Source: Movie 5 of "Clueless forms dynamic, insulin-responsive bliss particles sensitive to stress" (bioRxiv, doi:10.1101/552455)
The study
Clu is a ribonucleoprotein needed for normal mitochondrial function, and earlier work on fixed tissue found it in cytoplasmic particles. The authors image Clu in ovarian follicles of Drosophila females, live and fixed, under different conditions. A follicle consists of germ cells (nurse cells and oocyte) surrounded by somatic follicle cells.

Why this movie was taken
It is part of the basic live description of Clu, here in the surrounding somatic follicle cells. The dissected follicle, in culture medium, is from a clueless CA06604 female, a GFP trap line; grey-white signal is Clu::GFP. No drug or other treatment is stated for this movie. Single panel, spinning disk microscope, 60x. Scale bar 40 µm. The printed clock, read as min:s, runs from 00:00 to 03:30 over 201 frames, about 1 s apart. The written legend says one frame per second for 120 s, so the stated length does not match; the file label is Movie5.

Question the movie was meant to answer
How is Clu::GFP distributed in the follicle cells, and how does the signal behave over a few minutes?

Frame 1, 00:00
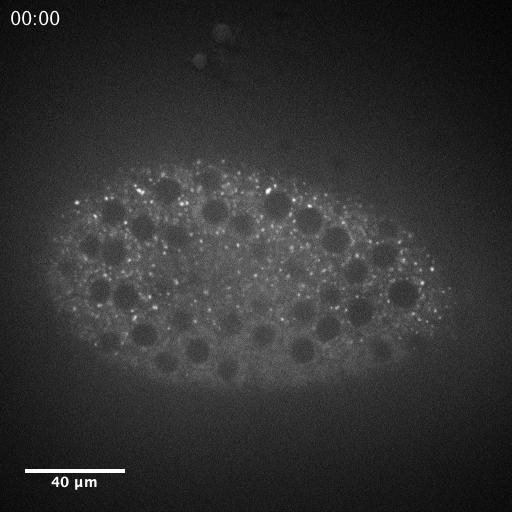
The somatic follicle cells form a one-cell-thick epithelium around the nurse cells and oocyte, which they support and later cover with eggshell. These secretory, growing cells depend on mitochondria. Clu is known from other work to bind mRNAs, including ones for mitochondrial proteins, and to associate with ribosomes and the mitochondrial outer membrane, so it may help local production or import of those proteins. Here GFP is carried by Clu expressed from its own locus, and the movie asks where Clu resides in living follicle cells and whether its particles move, merge or exchange over minutes.

At the start, Clu occupies two cytoplasmic pools: a diffuse haze and many discrete particles of uneven size and brightness. It is largely excluded from nuclei, which appear as dark discs about 10 µm across, in keeping with the polyploidy of follicle cells from mid-oogenesis. Particles lie between and around nuclei, with a few bright clumps that could be large particles or several unresolved ones. The sparser particles along one flank, and the missing nuclei near the centre, probably reflect the optical plane crossing a curved epithelium at different depths. Mitochondria are unlabelled, so particle contact with them cannot be judged, and one frame cannot show motion.

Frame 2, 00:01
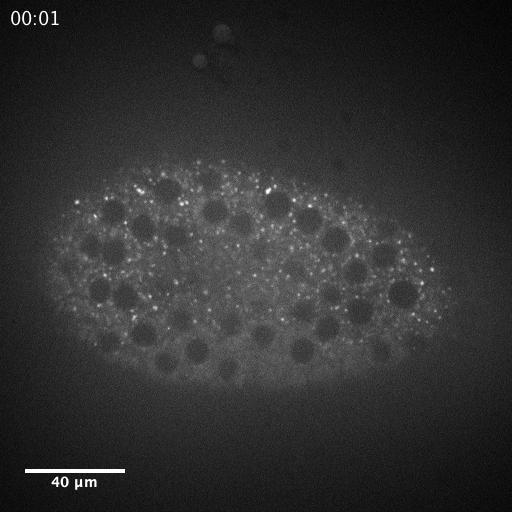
Over this one second, most Clu particles hold their places in the follicle-cell cytoplasm. The bright clumps beside nuclei keep their arrangement, and most recognisable single particles stay within roughly half a micrometre of where they were. Motor-driven cargo in other cells often travels about a micrometre per second, so few of these particles can be on a fast run at this moment. Crowding, or tethering to organelles or cytoskeleton, would probably confine them, although slow or intermittent transport would look the same over so short a step.

Some fainter particles sharpen or fade, but this is no more than expected from noise and small shifts through the thin optical section, so it is not evidence of assembly or dissolution. No fusion or splitting is clear. The diffuse pool and the exclusion of Clu from nuclei are unchanged, and unchanged brightness cannot reveal whether Clu molecules are exchanging between haze and particles.

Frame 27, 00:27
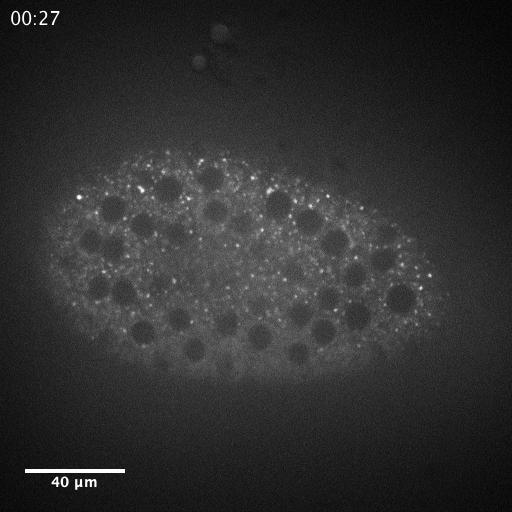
Clu stays particulate over these 26 seconds, and its larger particles persist, which argues against bright foci that form and vanish within seconds. The bright clumps beside two nuclei on the particle-rich flank can still be recognised, but their substructure changes: one looks more compact, the other looser and dimmer, and a nearby pair of particles rearranges by about 2 µm relative to its neighbouring nucleus. Such slow net displacement would fit confined wandering or intermittent transport along the cytoskeleton, and these sparse views could miss brief fast runs. Compaction may mean particles coming together, but overlap or a change in depth is equally possible, so I would not call it fusion.

The epithelium itself shifts by up to about 2 µm. Nuclei fade along the particle-poor flank while one sharpens on the opposite flank, so the follicle is probably tilting or rolling through focus. Particles gained or lost near its edges therefore do not show assembly or dissolution. The diffuse cytoplasmic pool and nuclear exclusion persist.

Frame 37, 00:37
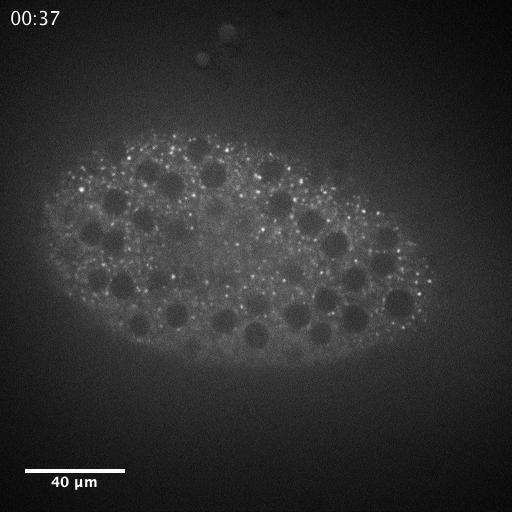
The whole follicle rolls, carrying its epithelium through the optical section, while Clu particles ride along inside their cells. The turn is slight until about 00:34, then quickens up to 00:37: more nuclei come into focus along the particle-rich flank, and others blur out along the opposite one. Neighbouring nuclei shift together by about 3 µm at one end and hardly at all across the middle. That is far faster than the collective migration that rotates younger egg chambers (micrometres per minute at most), so drift in the medium or a twitch of any remaining muscle sheath is more likely.

Against its neighbouring nucleus, the brightest isolated Clu particle stays within about half a micrometre over these 10 seconds, which fits confinement or tethering. The bright clump beside a nucleus dims and is lost just as the roll quickens, so it probably left focus rather than dissolved. The diffuse pool and nuclear exclusion also hold in the newly exposed cells.

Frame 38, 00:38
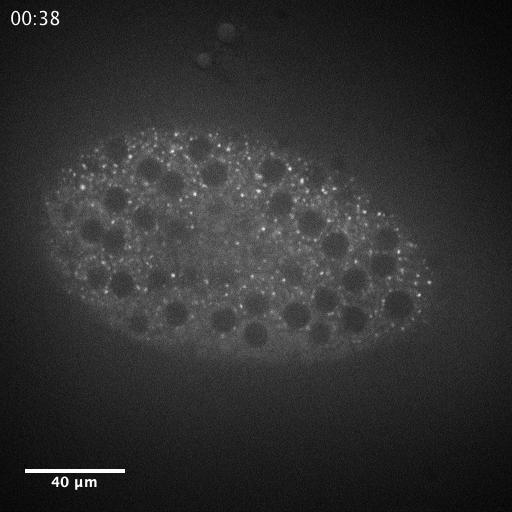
The follicle is still rolling, and its Clu particles are carried passively with their cells. Over this second the epithelium at one end shifts by up to about 1 µm, while the middle barely moves and the far end shifts by less than half a micrometre, roughly the opposite way, so the follicle also pivots slightly. The brightest isolated particle moves with its neighbouring nucleus, changing position relative to it by about 0.4 µm, little more than the positional uncertainty while both are changing depth. A real 1 µm/s run would have stood out against that nucleus, so this particle is not being transported fast at this moment, whether because of crowding, tethering or a pause.

More nuclei sharpen along the particle-rich flank and at the moving end, as one blurs on the opposite flank. Within one particle pair, one member brightens as the other dims with no change in spacing. This probably reflects depth, not Clu passing between them. No fusion, splitting or dissolution is clear.

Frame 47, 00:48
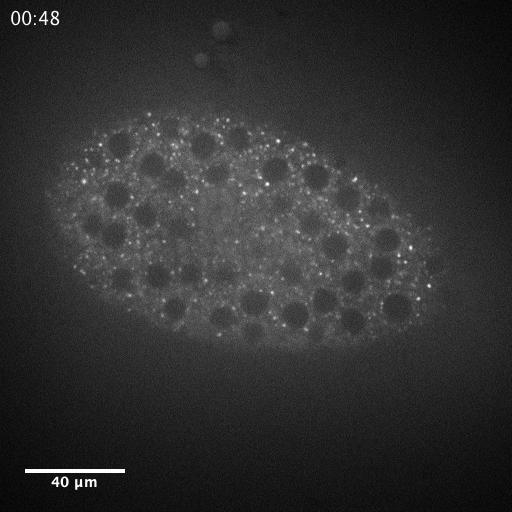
The follicle keeps rolling, but more slowly, so Clu particles are still mostly carried along with their cells. One end shifts about 2 µm in ten seconds, compared with about 1 µm in the previous second, while the other end moves about 1 µm the opposite way. New nuclei come into focus along the particle-rich flank, mostly by 00:45, as several on the opposite flank blur or disappear. Nearby loose bodies in the medium drift too, so fluid movement may be helping to turn the follicle.

Clu remains excluded from the newly exposed nuclei and granular around them, as expected if this distribution is shared across the epithelium. The brightest isolated particle again stays within about half a micrometre of its place beside its nucleus, extending the evidence for confinement. Beside another nucleus, a bright focus appears between 00:42 and 00:44, then holds its position to 00:48. The roll probably brought it into focus, although transport or coalescence cannot be excluded.

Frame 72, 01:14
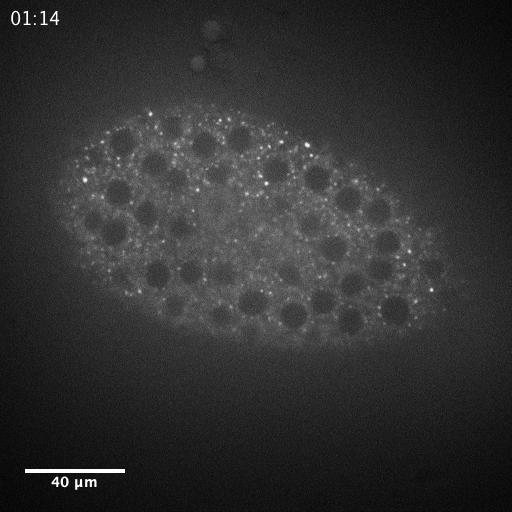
Clu particles mostly stay near their places while the follicle makes another small roll and pivot. Nuclei at one end shift about 1 µm one way and those at the other about 1 µm the opposite way. Most of this comes between 00:56 and 01:06, when loose bodies in the medium also drift, so fluid movement remains a likely cause. Nuclei along the particle-poor flank blur, while one at the far tip sharpens.

About four in five of the bright particles that can be followed end within 1 µm of their starting positions relative to neighbouring nuclei. This fits slow movement in crowded cytoplasm, or tethering, though excursions between views cannot be excluded. On the particle-rich flank, a faint focus becomes bright by 00:56 and remains so at 01:14, probably by changing depth, although local Clu accumulation could look alike.

Toward the opposite flank, particles begin to thin even around nuclei that stay sharp, from about ten to eight within 11 µm of a nucleus. The roll could still account for so small a loss. No fusion or splitting is clear, and the diffuse pool and nuclear exclusion persist.

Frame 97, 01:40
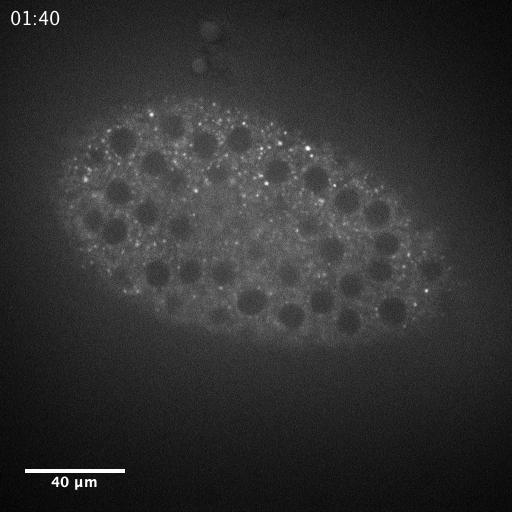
Follicle cells over much of the epithelium now show fewer Clu particles, while their diffuse Clu stays level. Distinct particles fall by about a fifth; they roughly halve toward the particle-poor flank and drop by about 40% near the pointed tip, but hold their number on the particle-rich flank. Many nuclei in the thinning cells stay as sharp as before, so a simple loss of focus explains little of it, and uniform bleaching should also have hit the haze and the other flank. Clu may be leaving particles for the haze, since oxidative or nutritional stress disperses Clu particles in germ cells without lowering Clu levels (PMC12136168). No stress is identified here, and a thin particle-bearing layer tilting out of the section remains possible.

The follicle meanwhile settles, with most nuclei shifting by less than 1 µm. Bright particles that can be followed end about 0.6 µm from their earlier places beside nuclei. If that were free diffusion, the coefficient would be about 0.01 µm²/s or less, very slow and in keeping with large assemblies in crowded cytoplasm, though trackable particles may be the least mobile. In one pair at the particle-rich edge, spacing shrinks from about 4.4 to 3.4 µm without contact. No fusion or splitting is clear.

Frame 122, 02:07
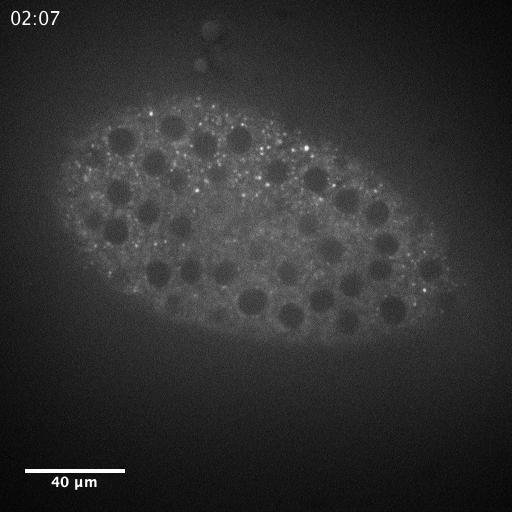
The follicle cells go on losing distinct Clu particles, by about another fifth, while the haze stays level. The loss again spares the particle-rich flank. It is now strongest around several nuclei in the middle and along the particle-poor flank, where cells that had roughly six to eight visible particles near the nucleus keep about one to three. Those nuclei shift by less than about 0.7 µm and stay about equally sharp. That strengthens the case for Clu leaving particles, though depth cannot be fully excluded because particles and nuclei may lie at different levels.

Particles that persist move little: most bright ones end within 1 µm of their places beside nuclei, as expected in crowded cytoplasm or with tethering. In the pair whose spacing had narrowed, the two move apart again slightly, to about 4 µm, and the smaller dims by only about a fifth, so their approach has not led to coalescence. On the other side of the bright member, a particle that was faint and about 6.5 µm away at 01:40 brightens in place, mainly by about 01:53, and ends about 5.4 µm away. Its path can be followed throughout, so it is not newly assembled; a small change of depth or Clu uptake could have brightened it. Nuclear exclusion persists.

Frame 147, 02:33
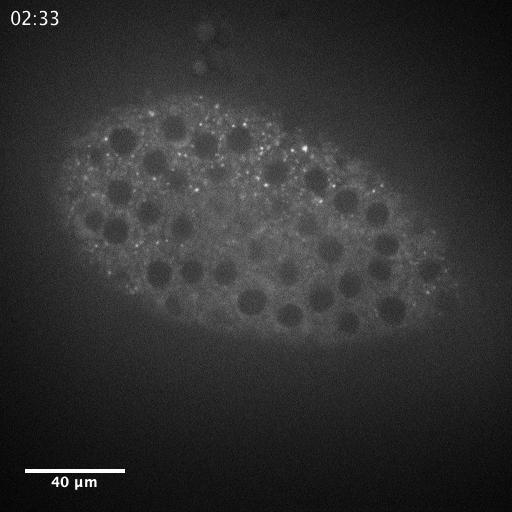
Particle loss continues although the follicle is now almost still. Most nuclei shift by less than about 0.5 µm over these 26 seconds and stay sharp, yet distinct Clu particles fall by nearly another fifth. Cells near the pointed tip and along the particle-poor flank are left with very few, and the loss begins to touch the particle-rich flank. The particles dim gradually and nearly in place, and the haze around them stays level. With so little tissue movement, dispersal of Clu into the diffuse pool becomes a stronger explanation, but the gain in haze would be too small to recognise, and a slight depth change of the particle-bearing layer is still possible.

The larger remaining particles still move slowly. Several on the particle-rich flank, including two beside nuclei, end within about half a micrometre of their places, whereas the brightest creeps about 0.8 µm relative to its nucleus, mostly after 02:20. Its companion stays about 5 µm away, and its smaller neighbour on the other side dims by more than a third without the brightest one gaining signal. That gives no support to merging. Nuclear exclusion persists.

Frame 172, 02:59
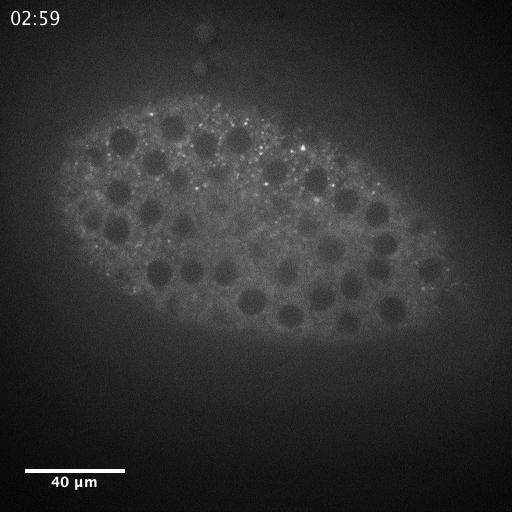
The somatic epithelium is now split between cells that keep Clu particles and cells that have almost none. The particle-rich flank still holds most of its particles, while cells toward the pointed tip and the opposite flank show little but haze around nuclei that remain sharp. A particle touching a nucleus at the blunter end fades gradually, mostly after 02:45, and a short row near the opposite flank thins to about one. Most nuclei shift by less than about 0.5 µm and keep their contrast, so focus explains this poorly, although one nucleus on that flank blurs slightly. Uniform bleaching is unlikely because neighbouring particles and the haze keep their signal. Dispersal into the diffuse pool remains the likelier reading, but it is not shown directly.

The surviving particles still creep only slowly. Two bright ones beside nuclei on the particle-rich flank barely move, and the brightest shifts about 0.6 µm relative to its nearest nucleus, leaving its companion between about 4.7 and 5.5 µm away without contact. Slow wandering in crowded cytoplasm, weak tethering or a brief transport step could each do this. Nothing shows fusion, and nuclear exclusion persists.

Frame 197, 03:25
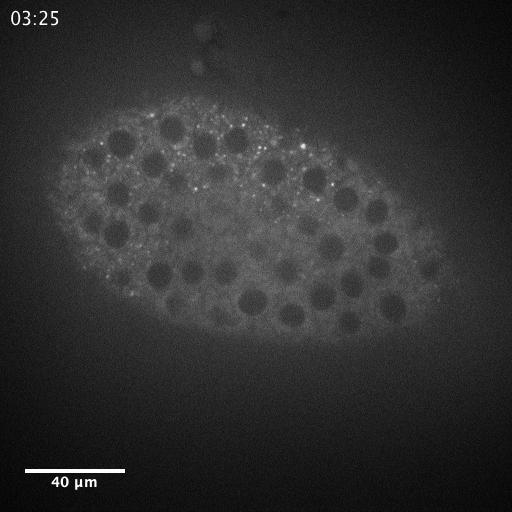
The follicle rolls and pivots again, partly reversing its earlier turn, but the lost Clu particles do not come back. Nuclei at one end shift up to about 1.5 µm one way and those at the other about 1 µm the opposite way, which returns them to within roughly half a micrometre of their arrangement at about 01:15. Then, cells near the pointed tip and the particle-poor flank held many particles; now they show almost none around similarly sharp nuclei. This is the strongest sign that Clu has left its particles there and that they have not merely tilted out of focus, though a residual difference in depth is possible. The reversal itself suits passive rocking better than directed epithelial migration.

The decline has nearly levelled off. The particle-rich flank keeps about as many particles as at 02:59, so neighbouring parts of the same epithelium respond differently. The brightest particle stays within about 1 µm of its place beside its nucleus, with its companion still about 5 µm away, and two other perinuclear particles largely keep their places. A focus beside a nucleus at one end becomes distinct from about 03:17, probably through the roll. Diffuse Clu and nuclear exclusion persist.

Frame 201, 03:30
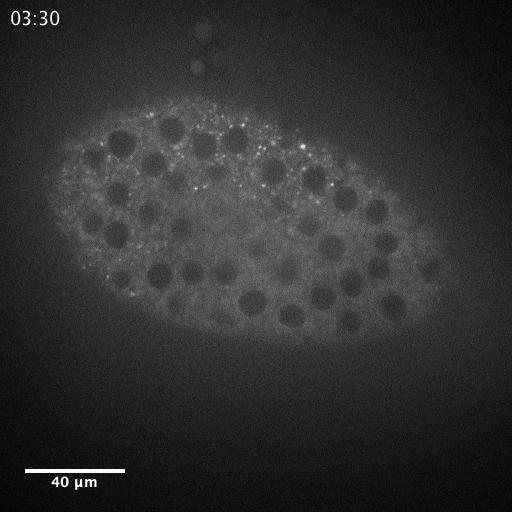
The follicle cells end with their diffuse Clu intact but with distinct particles confined largely to one flank and the blunter end. Over these five seconds almost nothing changes: most nuclei shift by less than about 0.5 µm, particle number is steady, and bright particles move about 0.2 µm. The brightest holds its place beside its nucleus, and a close pair on the particle-rich flank stays separate about 2 µm apart, so proximity alone does not make particles fuse within seconds. A fainter neighbour of the brightest, about 4.5 µm away, becomes slightly more distinct as a faint central nucleus blurs, probably through a small change of depth.

Across the movie, then, the larger particles of the rich flank are persistent, slow-moving assemblies, whereas most particles elsewhere disappear over about two minutes. Clu probably dispersed from them, since the nuclei around them stay sharp and the haze stays level, but a single plane cannot prove it. Z-stacks would test that, photobleaching recovery would measure exchange between the two pools, and a mitochondrial or microtubule label could help identify what restrains the particles.

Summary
Follicle cells form the somatic epithelium around the germ cells. Clu is known from other work to bind mRNA and to associate with ribosomes at the mitochondrial outer membrane (PMC4823986), so its location may bear on local protein supply to mitochondria, which are unlabelled here. Clu occupies a diffuse cytoplasmic pool and uneven particles, and is largely excluded from nuclei (00:00 to 03:30). The follicle rolls, mainly before 00:48, carrying particles with their cells; fluid drift is a likelier cause than epithelial migration. It then only rocks slightly, with a partial reversal by 03:25. Trackable bright particles mostly stay within about 1 µm of their place beside a nucleus over 26 seconds, and no clear fusion or splitting occurs.

The largest change is a loss of particles. Distinct particles in the section fall from about 270 at 00:48 to about 100 at 03:30, mostly by 02:59, while the haze stays within about 3%. Cells toward the pointed tip and the particle-poor flank lose nearly all of theirs around nuclei that stay sharp; the particle-rich flank loses only about a quarter.

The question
The movie answers the distribution part clearly. Clu::GFP in follicle cells is cytoplasmic, both diffuse and particulate, and largely absent from nuclei, as seen at 00:00, 00:37, 01:14 and 03:30, although by the end many cells show mainly the diffuse form.

It answers the behaviour part in good part. Followed against the nuclei from 00:48, particles move about 0.5 µm (median) in 20 seconds. In the paper's untreated germ-cell movie, tracked the same way, they move about 1.5 µm, so follicle-cell particles are markedly more stationary. Their displacement keeps growing over tens of seconds, to a typical 0.7 µm by 40 seconds, and does not level off quickly, so they wander slowly and are not rigidly fixed. Fast runs by small particles could be missed, molecular exchange is not measured, and a single plane cannot fully separate particle dispersal from depth.

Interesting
1. Clu particles vanish from part of the epithelium between about 00:48 and 02:59. The decline is certain. Moderate confidence goes to dispersal: nuclei keep their contrast and edges, uniform bleaching would have dimmed the haze and the rich flank too, and when the nuclei return near their 01:15 arrangement at 03:25 the particles do not. In the germ-cell movie, particle number falls only about a quarter over the same time. Oxidative stress, or long culture without insulin, disperses Clu particles in germ cells (PMC12136168), so dissection, culture or illumination stress could be acting here, but this is a guess. Z-stacks with particle counts per cell, lower light and media with and without insulin would test it.

2. The loss is regional. Cells near the particle-poor flank and pointed tip had many particles at 00:48 and almost none at 02:33, so their late emptiness is not a fixed cell property. Local stress, or a thin particle-bearing layer tilting out of the section, could explain the pattern. Z-stacks with apical and basal markers would separate these.

3. Surviving bright particles move slowly, and neighbours about 2 to 5 µm apart do not merge. They may be loosely tethered to mitochondria, endoplasmic reticulum or cytoskeleton, or slowed by crowding. Confidence in the slow movement is high, in tethering low. Organelle labels and microtubule or actin disruption would test tethering, while photobleaching recovery would test exchange.

